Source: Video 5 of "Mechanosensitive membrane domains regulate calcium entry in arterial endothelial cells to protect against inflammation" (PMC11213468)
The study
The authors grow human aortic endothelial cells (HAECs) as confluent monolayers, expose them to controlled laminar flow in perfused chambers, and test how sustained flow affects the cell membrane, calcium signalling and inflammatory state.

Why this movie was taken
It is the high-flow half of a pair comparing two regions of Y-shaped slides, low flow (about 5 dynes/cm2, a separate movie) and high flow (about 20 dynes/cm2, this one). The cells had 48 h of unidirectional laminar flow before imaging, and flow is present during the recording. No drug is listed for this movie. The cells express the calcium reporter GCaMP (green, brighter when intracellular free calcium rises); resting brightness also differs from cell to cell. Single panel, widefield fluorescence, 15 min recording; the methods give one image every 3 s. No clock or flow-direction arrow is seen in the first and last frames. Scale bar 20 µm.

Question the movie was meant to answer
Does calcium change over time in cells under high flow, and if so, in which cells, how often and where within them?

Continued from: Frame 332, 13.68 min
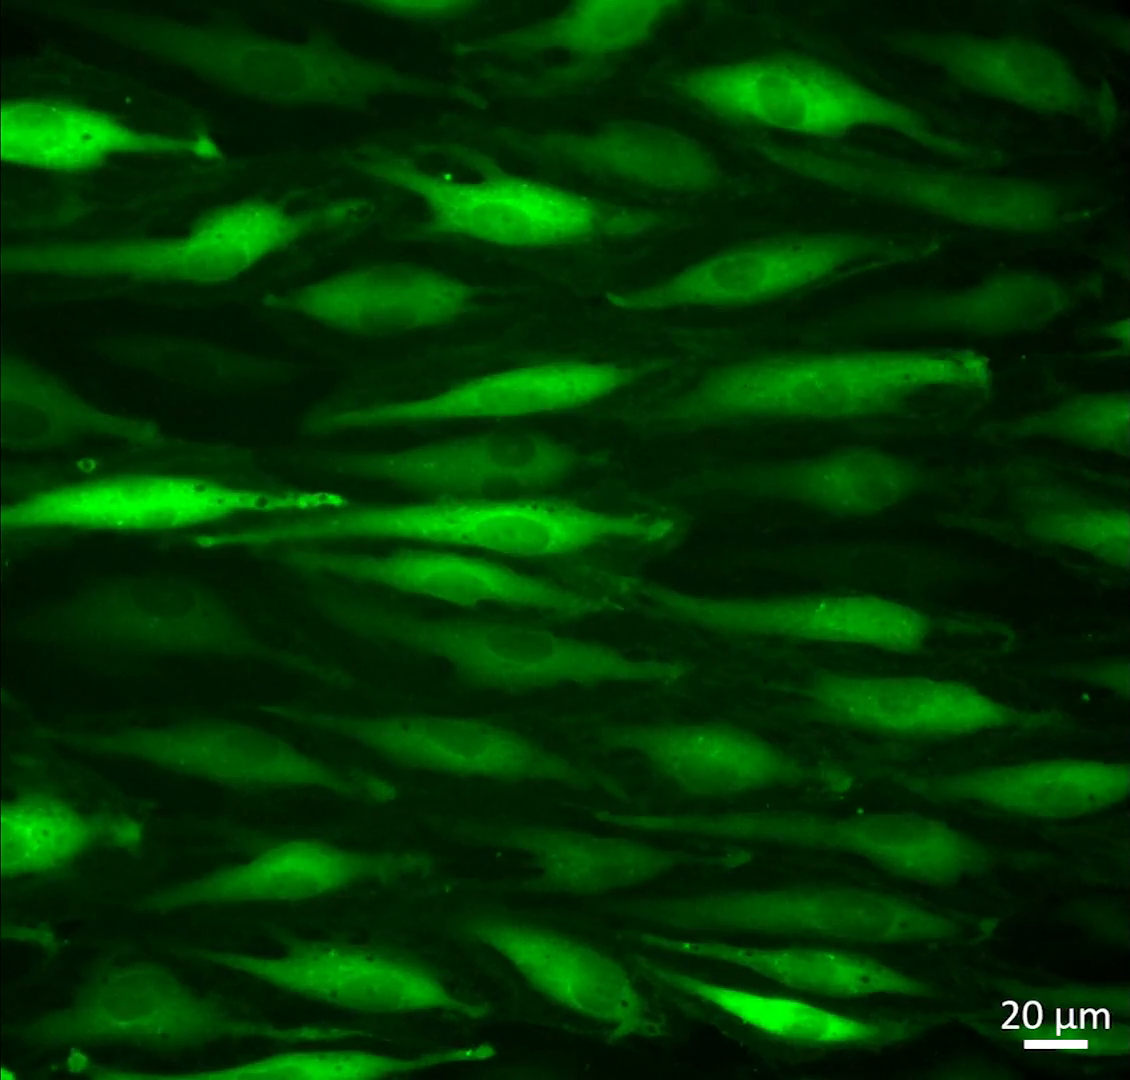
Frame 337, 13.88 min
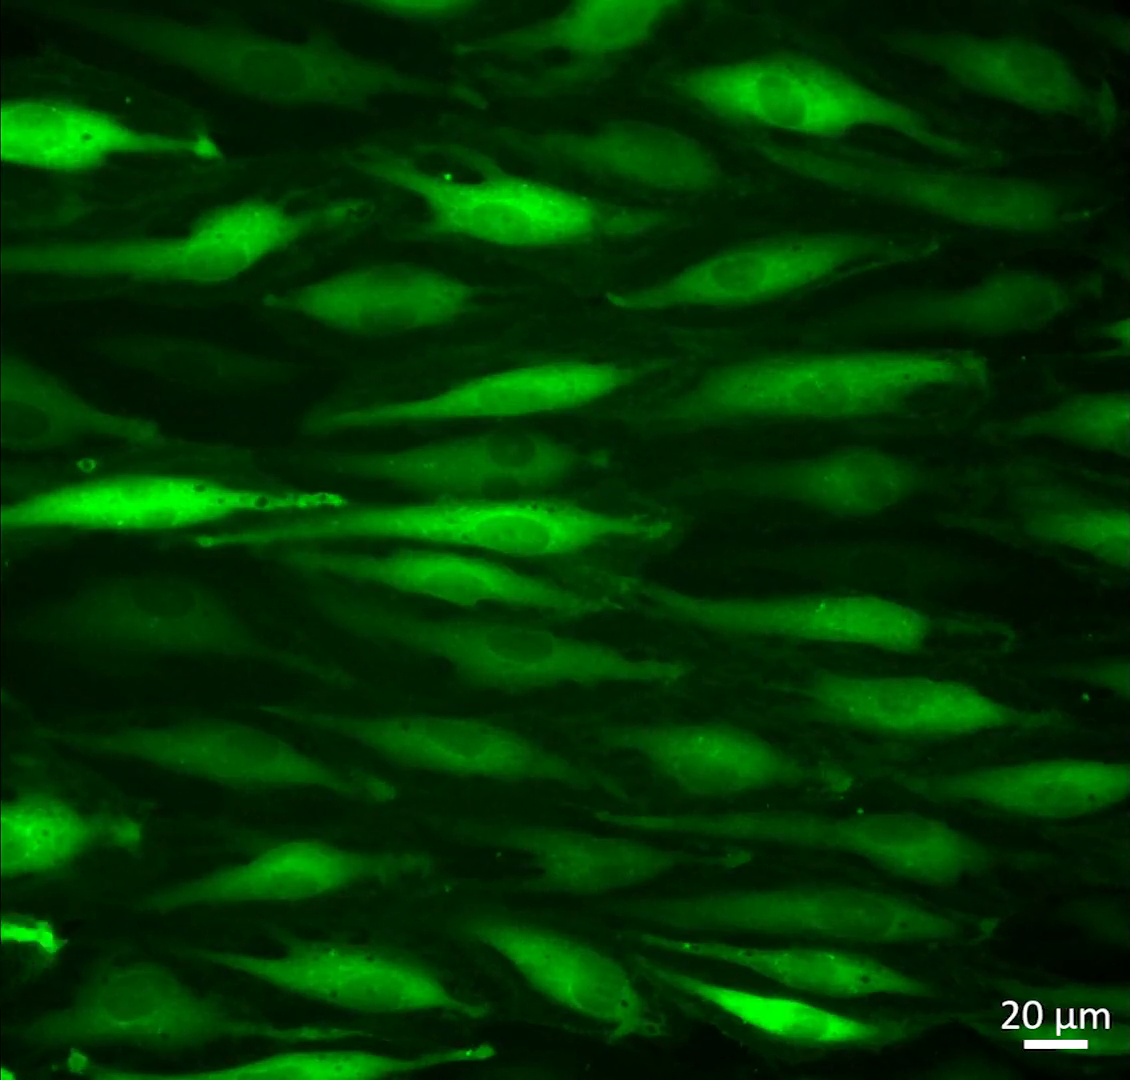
The cell end at the lower-left edge opens a strong calcium source, the largest pulse in the recording so far. Its ragged process is dim at 13.68 min and by 13.88 is about three times its resting brightness, over at least the last 20 µm, while the neighbours barely change. This is the site that flared at 0.50, at 6.94 to 7.19 and more modestly at 12.64, so its channels or release machinery can produce a large rise little more than a minute after a smaller one. The tip faces the favoured direction. However, its parent cell seems to lie outside the field, so this pulse cannot be called local: calcium may also be high in the unseen body.

The upper-right broad cell's ragged end falls back to rest, and so does the bright mid-field cell's end, with both bodies steady. Pumps and buffers have probably cleared calcium there after the sources closed. The small patch on the dim cell above rises again, only weakly. With quiet cells between these sites, independent control remains likeliest.

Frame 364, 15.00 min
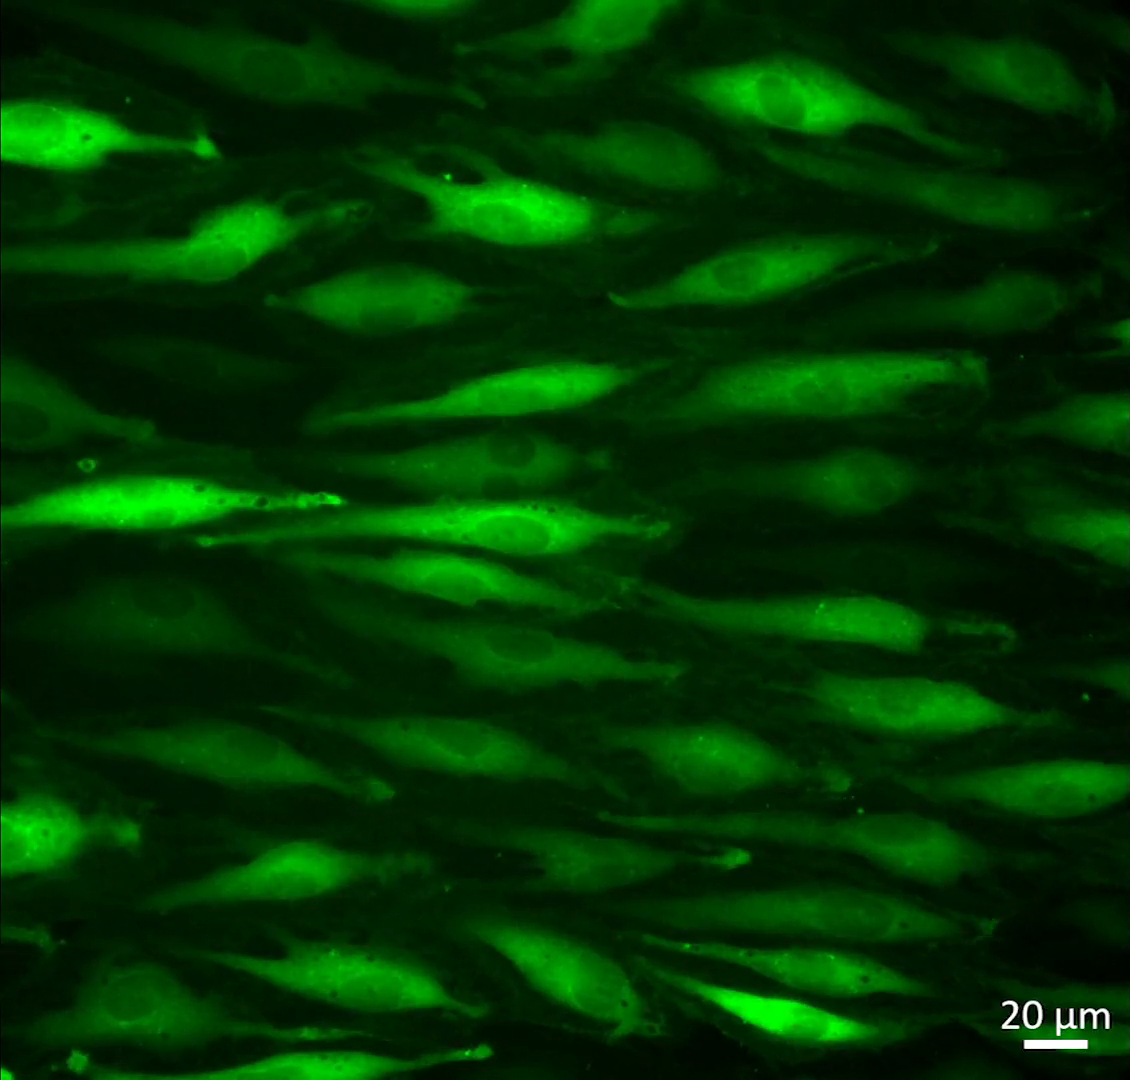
The endothelial cells keep passing calcium firing between separate cell ends up to the last frame. The ragged process at the lower-left edge is near baseline by 14.13 min, so its source has closed and pumps, buffers and diffusion have cleared the calcium.

By 14.38 the lower-right tip flares by more than 70%, and the lower-left spindle cell's left-edge process, which faces the other way, rises about 40%. By 14.63 that process is quiet and the same cell's right-facing tip is raised instead, another swap of ends with no visible rise in the body. The lower-right tip stays bright through 14.63, so its pulse lasted at least 15 s. Both tips are at rest by 14.88. The small tip of the dim lower-middle cell and the ragged end of a bright cell right of centre are then raised to the end, by about 75% and 50%, alongside a weak rise on the dim cell above the bright mid-field cell. No visible cell body follows.

After 48 h of high flow, then, signalling persists as brief pulses at reused, mostly same-facing ends, probably where channels or release machinery concentrate. GCaMP alone cannot identify that machinery or show that flow drives it.

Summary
Human aortic endothelial cells conditioned to high flow for 48 h keep cytosolic calcium near rest in their bodies while individual cell ends fire brief local pulses. Channel entry or ER release probably opens at a tip, and pumps, buffers and diffusion then clear calcium before it visibly reaches the body. More than twenty ends fired, and many were reused: the bright mid-field cell's ragged end most strongly near 1.5 and 5.2 min, the lower-left edge process near 0.5, 7, 12.6 and 13.9, and the process beside the large-nucleus cell at least ten times, most strongly near 1.0, 2.0, 6.2 and 11.4. Activity did not decline over 15 min. Most identifiable active ends faced one way along the aligned axis, but the lower-left spindle cell fired repeatedly at both ends and a second cell fired once at its opposite-facing taper. No pulse visibly spread between cells, and 27 measured bodies never rose more than about 3% above their local baseline.

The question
Largely answered for this field. Calcium does change under high flow, at tapered or ragged ends of dim and bright cells alike, with pulses of roughly 25 to 200% over the last 15 to 35 µm. Across 23 measured ends I count 74 pulses above 25%, or about five per minute over the field. Of these, 65 appear in a single 15 s picture, so most last under 30 s, and the longest three pictures. The file holds only 61 distinct pictures, one every 15 s, although the methods give 3 s, so rise times, brief pulses and order within 15 s are lost. Flow direction is unmarked, so the ends cannot be called upstream or downstream. In the companion low-flow movie the cells are rounder and not aligned, fewer sites change (about 12 against 29 by the same detection), and one cell brightens throughout its body, by at least 60%, near 14.6 min. With one field each, this suggests but does not prove that high flow favours local over whole-cell signals.

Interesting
1. *Cell ends retract.* Tips move about 2 to 5 µm toward their cell bodies over 15 min, at ends facing both ways, while nuclei stay put. This could be contraction, junction remodelling or light stress. I am sure of the movement but not its cause. Test with lower light, a membrane or VE-cadherin marker, myosin inhibition and calcium chelation.

2. *Two ends of one cell may take turns.* The lower-left spindle cell's ends were never clearly raised in the same picture (10 pictures at one end, 12 at the other), and six times one followed the other by one refresh, as at 1.24 to 1.49, 4.46 to 4.71 and 8.43 to 8.68 min. Low confidence, since chance gives no overlap about one time in ten. Test with faster imaging of many cells, and local uncaging at one end.

3. *A reporter-poor oval lies beside an active end.* Next to the upper-right broad cell's ragged end it is faintly outlined at the start and clearer by about 4 min. It could be a vacuole, a thinned region or a gap. Moderate confidence. Test with a membrane dye and confocal sections.

